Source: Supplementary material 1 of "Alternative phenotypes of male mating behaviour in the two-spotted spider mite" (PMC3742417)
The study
The authors film adult males of Tetranychus urticae around a female in the last moulting stage (teleiochrysalis, before the adult female emerges), and compare how individual males behave before mating and towards other males.

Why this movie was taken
It is part of the basic description of male behaviour near a teleiochrysalis. The mites are untreated, from a laboratory culture on kidney bean leaves. In the main observations about 100 adult males and one teleiochrysalis female were put on a 1.5 cm piece of bean leaf, far more males than normal, and filmed through a binocular microscope; whether this clip used exactly that set-up is not stated. Colour view, single panel, 640 by 480 pixels, no fluorescent markers. No clock or scale bar is seen in the first and last frames; the frame interval, and whether the clip is continuous or time-lapse, are not stated.

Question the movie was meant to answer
How does a male near a teleiochrysalis female behave towards her, and what happens, if anything, when other males come near?

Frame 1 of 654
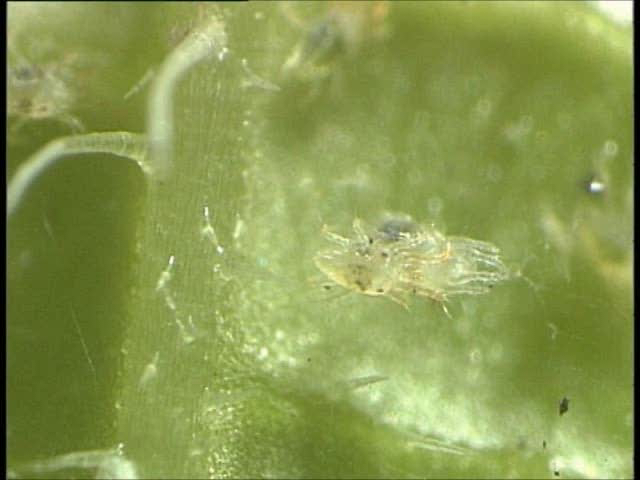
The system is a guarding pair of two-spotted spider mites on a bean leaf. In *Tetranychus urticae*, the female passes a motionless moulting stage, the teleiochrysalis, building her adult cuticle beneath the old one. First-male sperm usually takes precedence in this species, so a male gains most by being there when she emerges. From other work, males find such females by contact and volatile cues and by silk, then stay on or beside them, and may grapple with rivals using their forelegs and mouthparts. The eggs she later lays are haploid sons if unfertilised and daughters if fertilised, so a male passes on genes only through her daughters.

Here a male is probably already guarding: a small, yellowish, tapering body with jointed, amber-tinged legs lies against and partly over a paler body. That paler body is probably the female, her legs held out straight and glassy, as in a quiescent mite; their silvery look suggests air beneath a separating cuticle, meaning a late moult. The dark patch is probably gut contents. The overlap makes exact body boundaries uncertain. Other mites, out of focus, sit near the vein and at the leaf's far side, but none touches the pair. The movie will test whether the male stays, and how he responds if one approaches.

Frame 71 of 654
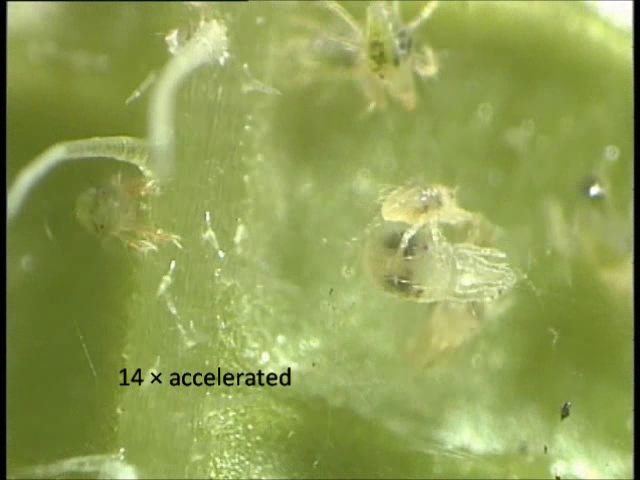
The guard is contested and answers by chasing the intruder off. A second mite with darker gut contents, probably a male, walks head-first to the pair until its forelegs touch him. He pivots on the female, and for a moment both hold her: the intruder across her rear, the guard on her far flank with forelegs pointed at it. The intruder runs off past her near side with the guard close behind, forelegs at its rear, leaving her bare. He then backs up to her hind legs first, turns and remounts, and settles along her far flank with legs across her back. A dark mark beside his left eye shows before and after, so this is almost certainly the original guard and no takeover occurred. In other work guards chase rivals and strike with raised forelegs (PMC5513254); no strike is resolved here. By the end he has turned outward, and another moving mite is on her opposite side.

The uncovered female confirms the earlier identification: her rounded body has paired dark patches, probably gut contents, and her legs stay stretched forward. She doesn't move away, as expected of a moulting mite, so access to her depends on the males. The caption gives 14-fold acceleration, so from touch to remounting takes perhaps 11-13 s if the clip plays at an ordinary 25-30 frames per second.

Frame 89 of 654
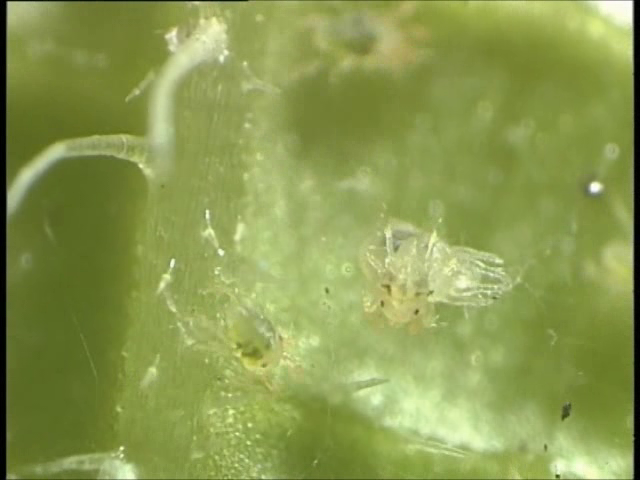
The contest turns into mounted guarding: the guard leaves the female's flank for her forward end, and the mite on her opposite side walks off, facing away, leaving her briefly bare between them. He swings back along her far flank and lies across her back, the mark beside his left eye again visible. Going round her front may have been a move to intercept the newcomer, though no contact is resolved.

Once on her, he doesn't settle lengthwise. He pivots and edges forward until his paired eyespots and forelegs project past her flank, on the side where the rival had been, uncovering part of her dark gut patch behind him. Meanwhile another mite walks across the vein toward the pair. His turn could be a response to leaf vibrations, silk or touch from other mites, or simply repositioning on her; no contact with the newcomer is visible. Covering her with his body probably limits rivals' access. The female, legs still outstretched, shows no response.

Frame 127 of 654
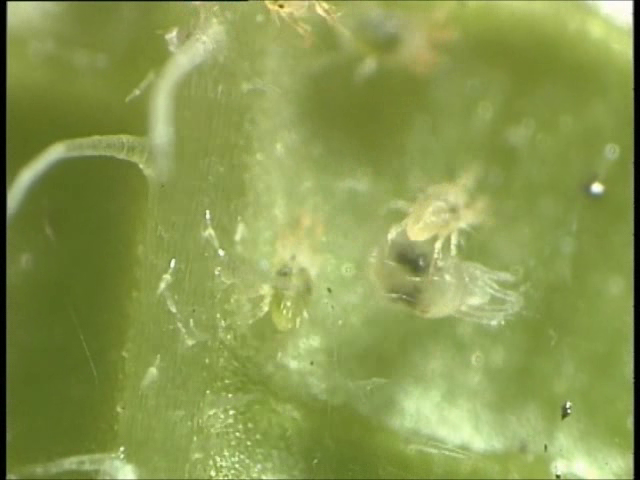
The guarding male holds the female through a nearby approach, then loosens his hold. He swings around on her, nearly reversing his heading, and settles across her rear with his hind legs still on her back. He hardly moves there while the greenish mite from the vein wanders back and forth, then turns toward the pair. When it comes close beside his head, he shifts and spreads his forelegs outward, away from the female. That could be threat, probing by touch or the start of a step; no grappling is resolved.

Afterward a pale male, probably the same one, stands on her far flank, facing away but with his rear end and legs still over her. Her paired gut patches are exposed again, yet the greenish mite stays a short distance off and doesn't take her. Its green gut suggests recent feeding on leaf cells, whereas the guard's pale body may mean he has fed less, though its sex is uncertain. The female remains motionless.

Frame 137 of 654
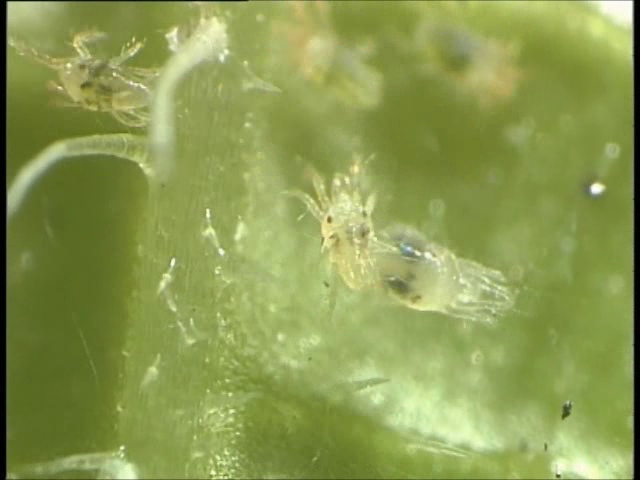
The guard turns to face other mites without giving up the female. As the greenish mite moves off, a darker-bodied mite walks in head-first. The guard pivots from her far flank around to her rear and points his head and outspread forelegs toward them. The newcomer comes within about a leg's reach, and their leg tips may touch, but I can't resolve a push or grapple. It then turns aside and walks away across the vein, while the greenish mite retreats toward the leaf's far side.

The guard probably tracks rivals by touch and vibration through leaf and silk, perhaps helped by his simple eyes. His turn fits threat or defence, but the newcomer may simply have been passing, and its sex is uncertain. Once they have gone he stays just off her rear, forelegs spread and hind legs reaching onto her back, probably keeping touch with her while facing outward. She remains still, both gut patches exposed.

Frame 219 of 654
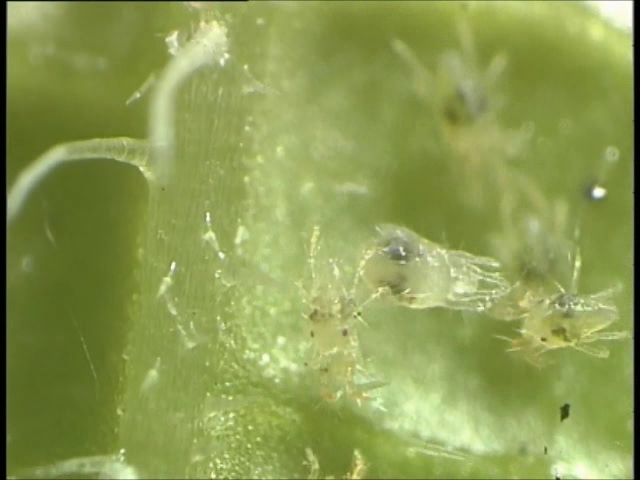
The guard defends from a moving position, repeatedly leaving the female's back to face outward and then closing on her again. As a mite comes along the vein side, he swings off her rear, his amber-tipped forelegs apparently pointing toward it and his hind legs trailing onto her. He works round to her near flank and out again, a hind leg on her. When a green-gutted mite then comes down between him and the vein, he turns to it with forelegs spread; their front ends overlap briefly as it slips past, mostly hidden by his body, and it walks on. He then turns head-first onto her back, and later reverses as a mite lingers beyond that flank, ending stretched toward it with a hind leg still reaching her. I see no sustained grappling, and the dark mark beside his left eye supports this being one male through the fast turns.

Touch through the hind legs probably lets him meet rivals without losing her. His preference for her rear makes sense, since mating takes place from that end once she emerges. But he can face only one way: by the end, other mites have gathered by her outstretched forelegs, one almost touching them. Their sex is uncertain, and she stays motionless.

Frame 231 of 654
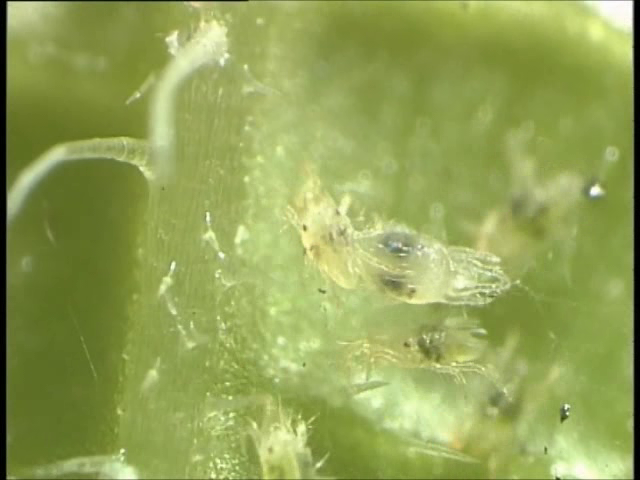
The guard briefly gives up touch with the female, then reclaims her before the nearest mite can use the gap. The green-gutted mite leaves her outstretched forelegs and walks along her flank toward his end. He keeps one long leg on her rear at first, then moves a short way off, blurred by speed, with no leg visibly reaching her. The mite swings out from her flank, and he soon has his tapered rear end and hind legs back over her, head outward. I see no contact between them, so he may have repelled it, or it may simply have been passing.

He then pivots toward her far side, leaving his back to that mite, which now stands alongside her. Its tapering hind body suggests a male, but it doesn't mount her. Perhaps an occupied female deters it, or it isn't courting. More mites gather nearby, so guarding probably demands repeated re-covering; she remains motionless.

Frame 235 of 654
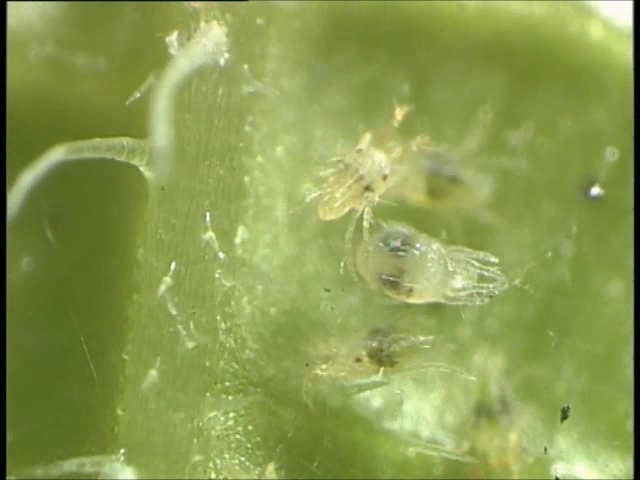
The guard now meets a rival head-on, the closest the movie has come to a fight. A mite that had stood beyond the female's outstretched forelegs comes quickly along her far side, its amber-tinged front end leading. The guard steps off her rear and first points straight outward, then pivots toward the newcomer until their front ends meet or overlap, with amber forelegs raised between them. This fits the foreleg sparring known between males of this species, but the rival is out of focus, so I can't tell pushing from touching, or whose legs are raised.

His body has left her completely, yet his long hind legs still stretch back to the edge of her rear. That probably keeps her located by touch while he blocks the way to her. The cost is an open near flank, but the green-gutted mite there edges past toward the vein without turning to her, which favours passing over courtship. She stays motionless.

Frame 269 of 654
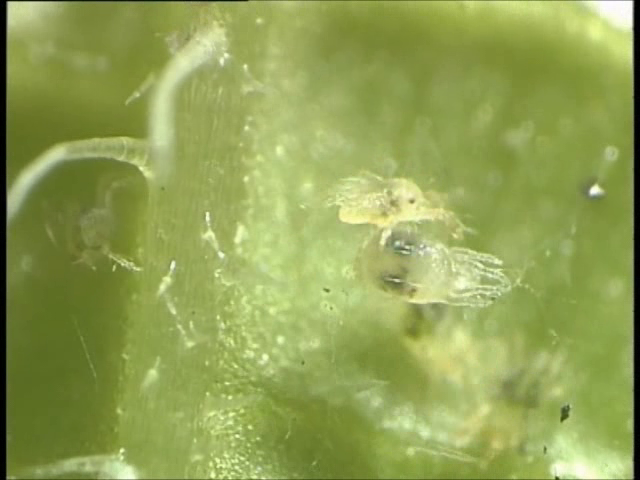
The guard's head-on encounter doesn't become a sustained fight; he returns to circling the female on a tether of touch. He first lies along her far flank, then swings around her rear, tapered end toward her, as a green-gutted mite passes close beside or partly beneath him. This may be the rival he had just met. He then stretches well out from her near rear corner, with long hind legs still reaching her, which strengthens the idea that leg contact keeps her located while he faces outward. No push or grapple is resolved.

His defence isn't simply aimed at the nearest mite. A green-gutted mite, probably the same one, ends up against her near flank with its front end pointing away, yet he pivots back across her rear to her far flank. He may not detect it there, or may ignore a mite that isn't courting. Despite this access, it makes no visible attempt to mount. She remains motionless, legs outstretched, still unmoulted.

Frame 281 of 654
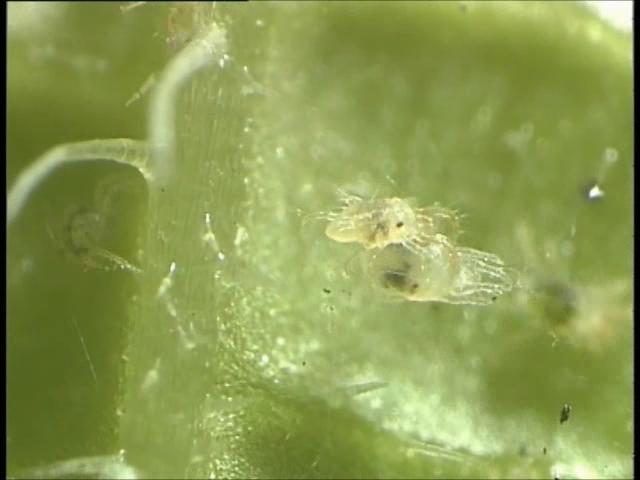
The guard shifts from patrolling to holding: as the crowd thins, he stops circling and draws in over the female. He starts along her far flank, then slides toward her rear and leans in, laying his front legs across her back and partly covering her far gut patch. He keeps that pose with only small shifts, facing roughly as she does, his tapered rear end beyond her. Contact has thus passed from trailing hind legs to front legs, which in mites carry many touch and chemical sensors, so he is probably now sensing her, perhaps including how close she is to moulting.

The green-gutted mite leaves her near flank without having mounted, which supports passing over courtship. Another moves close to her outstretched leg tips and ends with its amber front end pointing away. The guard doesn't turn outward to meet it, so nearness alone doesn't trigger defence; an approaching head, touch or male cues may matter more. She remains motionless and unmoulted.

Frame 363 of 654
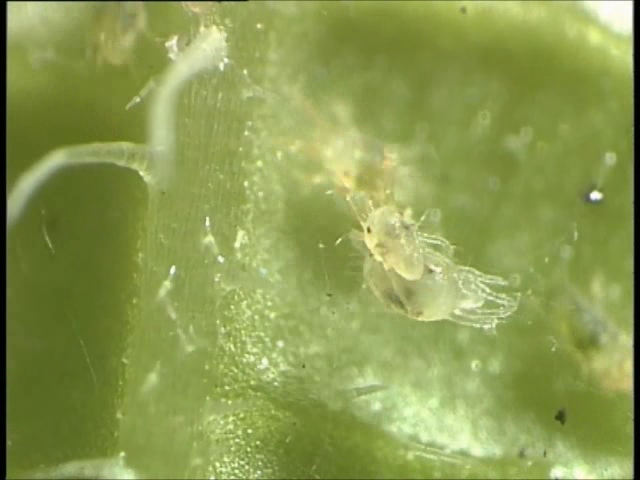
The guard alternates between holding and facing outward, and now falls on a mite that has just passed him. He first moves from the female's far flank to her rear and near side, wrapping his amber-tipped forelegs over her, and keeps that hold while a green-gutted mite approaches along her near flank. As it comes within a foreleg's length he swings crosswise, forelegs stretched off that flank and hind body on her back, and it walks on toward the vein. He then curls around her rear.

A mite next comes head-first to her near flank, and he stays still. It seems to go in under the pair, out of focus, because its body vanishes there as amber forelegs emerge beyond her rear, pointing outward. Only when it comes out in front of his head does he turn on it, and by the end his forelegs overlap its green-gutted rear as it heads away, his own rear end still on her. This is contact from behind, closer to driving a mite off than to sparring; no strike is resolved. It suggests that what lies before his head and forelegs sets off defence more than nearness alone.

She now lies slightly turned, probably shoved by his scrambling, her legs still outstretched and unmoulted. Anchoring his rear on her probably lets him challenge without conceding her.

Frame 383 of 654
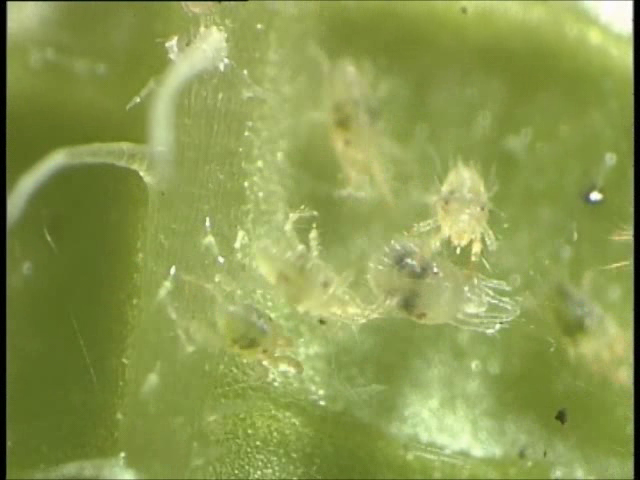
The guard breaks contact, and a rival reaches the female before he has returned. He first turns off her far flank with one long leg still stretched across her back, then steps clear, and she lies bare while he stands about a body length off, facing away. This weakens my tether idea: leg contact isn't always kept. No rival is visible in front of him, so this may be a search or the tail of a pursuit.

The gap doesn't last. A slender, tapering mite, probably a male, comes from the vein side to her rear just as the guard turns back. The two meet head-on beside her far flank, their forelegs apparently touching. This fits sparring between males, but I can't see a push. By the end the slender mite lies off her rear with its forelegs reaching her, and the amber-fronted mite facing her far flank is almost certainly the guard, since he can be followed the whole way out and back.

That both face her suggests her cues draw them, more than chance passing would. She stays still and unmoulted, so neither can yet mate; the contest is over position.

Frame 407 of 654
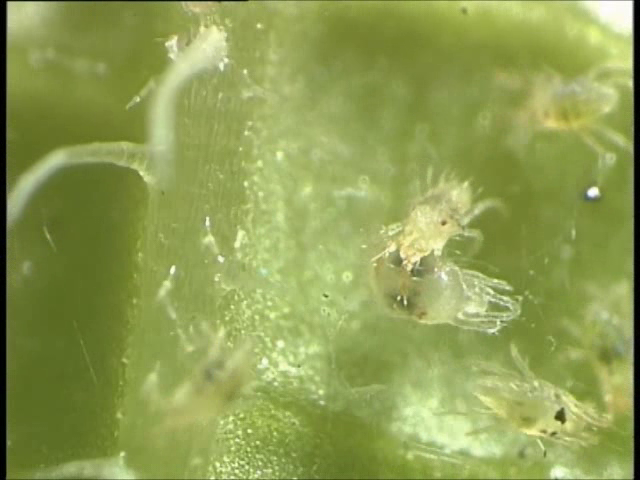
The contest resolves without a sustained fight: the amber-fronted guard on the female's far flank takes hold of her, while the mite at her rear turns and walks off. He leans in head-first and lays his forelegs across her back as the other leaves, so the head-on meeting and his advance probably displaced it, though it may have given up on its own. As he settles, the dark mark beside his left eye shows again, so her holder has not changed.

He then stays put, shifting his forelegs from her gut patches to the margin of her rear and back onto her back. This is probably chemical and tactile sensing as much as gripping, which supports the earlier idea that holding lets him monitor her.

A second mite walks down along the vein, and the one that left, probably, loops round past her near side and outstretched legs, then heads away. He doesn't turn to face either, so passing mites out of reach seem not to trigger defence. She remains still and unmoulted.

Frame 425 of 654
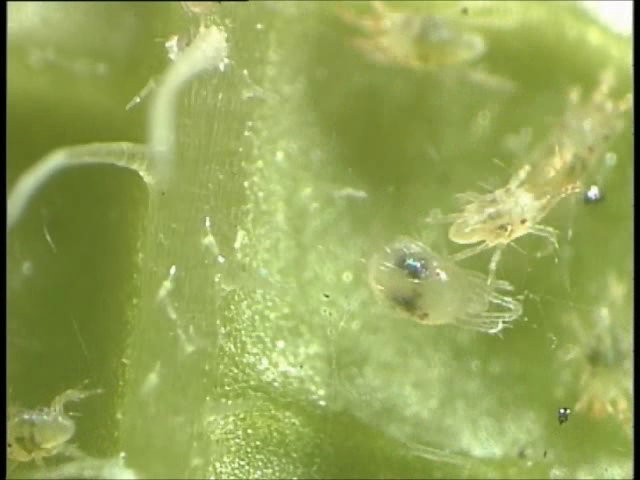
The guard leaves the female to go after a mite that passes within reach, which looks more like driving a rival off than a mutual fight. He is still holding her far flank when a slender mite, its tapering hind body suggesting a male, turns in from her near side and walks past her outstretched leg tips. He swings from her flank over her front end, amber forelegs reaching toward the passer's rear. He pauses with his forelegs over her legs, then steps off as it moves on.

By the end his forelegs meet or overlap the rear of this out-of-focus mite, which heads away. Contact from behind fits pursuit, though he could be probing by touch and taste to identify it; no push is resolved.

He had ignored mites farther off, which supports short-range detection, probably by touch or vibration. His hind legs still reach toward her, so the tether idea holds here, but her back lies bare. She stays still and unmoulted.

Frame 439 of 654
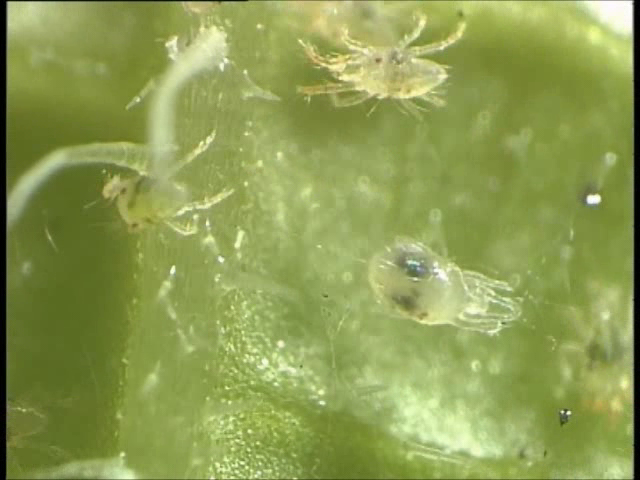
The guard's pursuit again breaks the guarding bond: he leaves the female altogether, and she lies bare with no male beside her, this time for longer than before. His hind legs still reach toward her outstretched legs as he starts off, then he follows the retreating mite well beyond leg's reach. The tether therefore isn't a fixed limit, since he gives up touch to keep going. Near the leaf margin two solid bodies, one sharp and one out of focus, overlap and shift together, so this is prolonged contact, perhaps one mite climbing over or grappling the other; no strike or bite is resolved. Chasing probably removes a rival at the risk of losing her.

The pair then separate at the leaf's far side: a pale, amber-legged mite draws clear of the other, which stays near the edge, and ends up facing the vein rather than her. It is probably the guard, but I can't tell the two apart while they overlap. A green-gutted mite meanwhile crosses to the vein, without turning to her.

That nobody takes the vacancy at once suggests her cues work mainly at short range. She remains motionless and unmoulted.

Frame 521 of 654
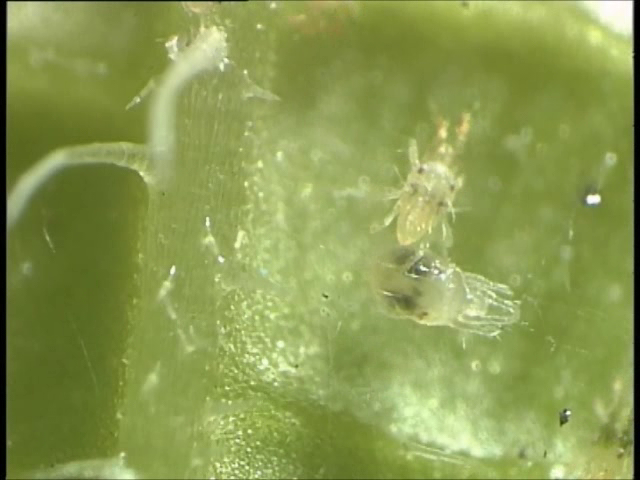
The guard comes back to the vacant female and resumes guarding. The pale male from the leaf's far side walks in until his amber forelegs almost reach her far flank, and the dark mark beside his left eye identifies him as almost certainly the former guard. He doesn't mount at once. He turns away and stands a short way off facing outward, perhaps toward mites near the leaf edge, then heads past her toward the vein before turning back and climbing head-first over her rear. This looping approach fits a guard checking for rivals before settling, though local search guided by her short-range odour or silk would look similar. In all that time no other mite takes her.

As a tapering mite with a dark green gut nears, he reverses, pointing his forelegs outward while keeping his rear on her. That mite angles toward the vein and is gone by the end, with no visible contact. He then stretches farther out, still reaching her with his hind end, so the anchored outward posture returns even after a full separation. She remains motionless and unmoulted, her darker rear probably just in his shadow.

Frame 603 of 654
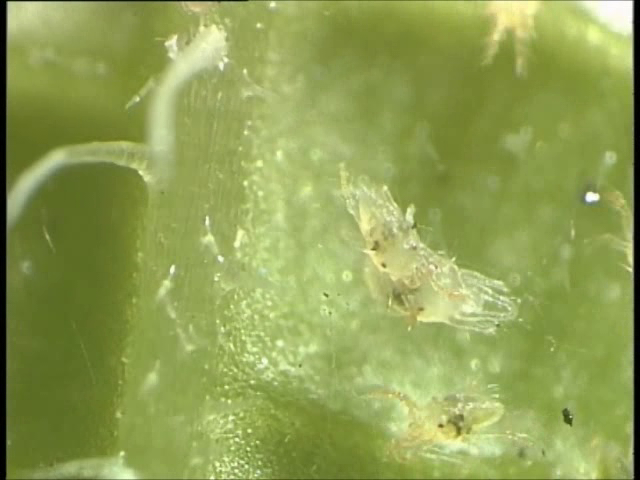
The guard meets his most direct challenge, engages it head-on and keeps the female. He first stretches out off her far flank until his body leaves her, circles to her rear and climbs back on, gripping her back with amber forelegs. A green-gutted mite walks in from the leaf's far side with its head and forelegs toward the pair. He swings off her back, its foreleg reaches his body, and he turns into it so that their front ends overlap with forelegs among each other's, while his hind legs stay on her. In other work males fight this way, raising and spreading the first legs to strike (PMC5513254); I can't resolve a strike.

They part, but the rival circles by the vein side to her rear and gets its head and forelegs onto her back while he faces outward on her far flank. He turns in with his forelegs over her, and almost at once the rival has turned away and he holds her. This fits eviction, although the decisive instant is too quick to see. Coming back to lay its legs on her makes the green-gutted mite probably a well-fed rival male rather than a passer-by.

He then holds almost still, sensing or restraining her, while mites pass farther off, again consistent with short-range defence. The mark beside his left eye shows this is still the same male. She remains unmoulted.

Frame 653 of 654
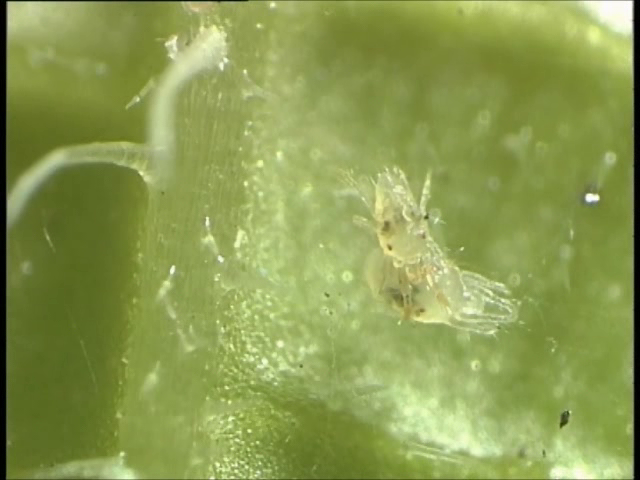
The guard completes one more cycle of leaving and returning, and the movie ends with him holding the female. Other mites gather, one green-gutted mite walking in on her far side and another close to her near flank. He swings from his head-first hold to lie along her far flank, then turns outward as the far one passes within about a leg's length, rear end at first over her. It has moved off by the time he faces it, and he steps clear anyway, so this looks like pursuit or a check of the surroundings; no contact is resolved. He ignores the other mite as it wanders past her outstretched legs behind him. Still within about a body length, he turns back and lays his amber forelegs across her, nearly his starting pose, then holds still as the area empties.

A dark speck stays on the same side of his body through these turns and matches the mark seen earlier, so this is probably one male throughout. His return without a visible rival in front of him suggests that her nearby odour, silk or touch draws him back. She remains unmoulted, so the clip shows guarding, pursuit and at least one head-on engagement, but no mating and no resolved strike.

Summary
A moulting female spider mite cannot flee, so access to her depends on the males. In other work the first male to mate sires at least 95% of her offspring (PMC11255374), which favours a male who is present when she emerges. Her odour, silk and touch probably keep males close. The caption gives 14-fold acceleration, so the clip covers only about five to six minutes if it plays at 25-30 frames per second.

A dark mark beside his left eye suggests that one male guards her from frame 1 to frame 653. An intruder reaches the pair at frame 17; both are briefly on her, then he follows it away (29-33), leaves her bare, and is back on her by 41. Through frames 81-361 he mounts, pivots and faces outward, often with his hind legs or rear on her, and holds her with his forelegs in between. He steps off at 369, meets a rival head-on beside her at 381 and holds her again by 387. At 425-437 he follows a passing mite to the leaf margin, and he remounts by 491. At 555-561 he engages a green-gutted mite front-to-front; it circles round and gets its forelegs onto her at 577, but has turned away by 579 with him holding her. He holds her at 653. She never moults, which is unsurprising in a stage lasting about a day (PMC10391926).

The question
The movie answers it largely. It clearly shows a male staying on or beside the female, laying his forelegs over her (frames 281, 407, 653), and returning after every absence, including a long one (425-491). When other mites come near, he often turns outward with forelegs spread (137), meets them front-to-front (235, 381, 555-561), or leaves her to follow one (31, 425-437). At other times he ignores them (269, 281, 617-635). This fits the fighting tactic described in this species, in which guards keep their position by fighting and chasing rivals; some males instead don't respond when challenged, and are attacked less (PMC5513254). Two limits remain. Foreleg contact is visible, but no strike, silk attachment or bite is resolved. The other mites' sex is uncertain, so each departure fits eviction without proving it.

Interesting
1. The guard often faces outward with his hind legs or rear on the female (137, 235, 521). Touch may keep her located while he meets rivals. The posture is clear but its function is a guess, and he sometimes lets go and still finds her (33, 371, 439). Test: move the female slightly during an outing, with her odour and silk controlled, and compare return times with and without leg contact.

2. The guard responds inconsistently to nearby mites, so distance alone doesn't explain his defence. He stays still while one seems to pass beneath the pair, then turns on it when it emerges before his head (351-363). What he touches with his forelegs may matter, and some ignored mites could be females or non-fighting males, which other work describes as cryptic to rivals (PMC6894581). I am moderately sure of the pattern but not its cause. Test: present fighting males, non-fighting males, females and dead mites at set distances and headings.

3. The guard looks pale while many passers-by have green guts, so guarding may cost feeding time. Confidence is low: a green-gutted mite here behaves like a rival (577), a male in another clip of this study holds a female with dark gut contents showing, and sex, age and lighting could matter. Test: mark males, then compare gut pigment and feeding in guarding and non-guarding males of equal age.

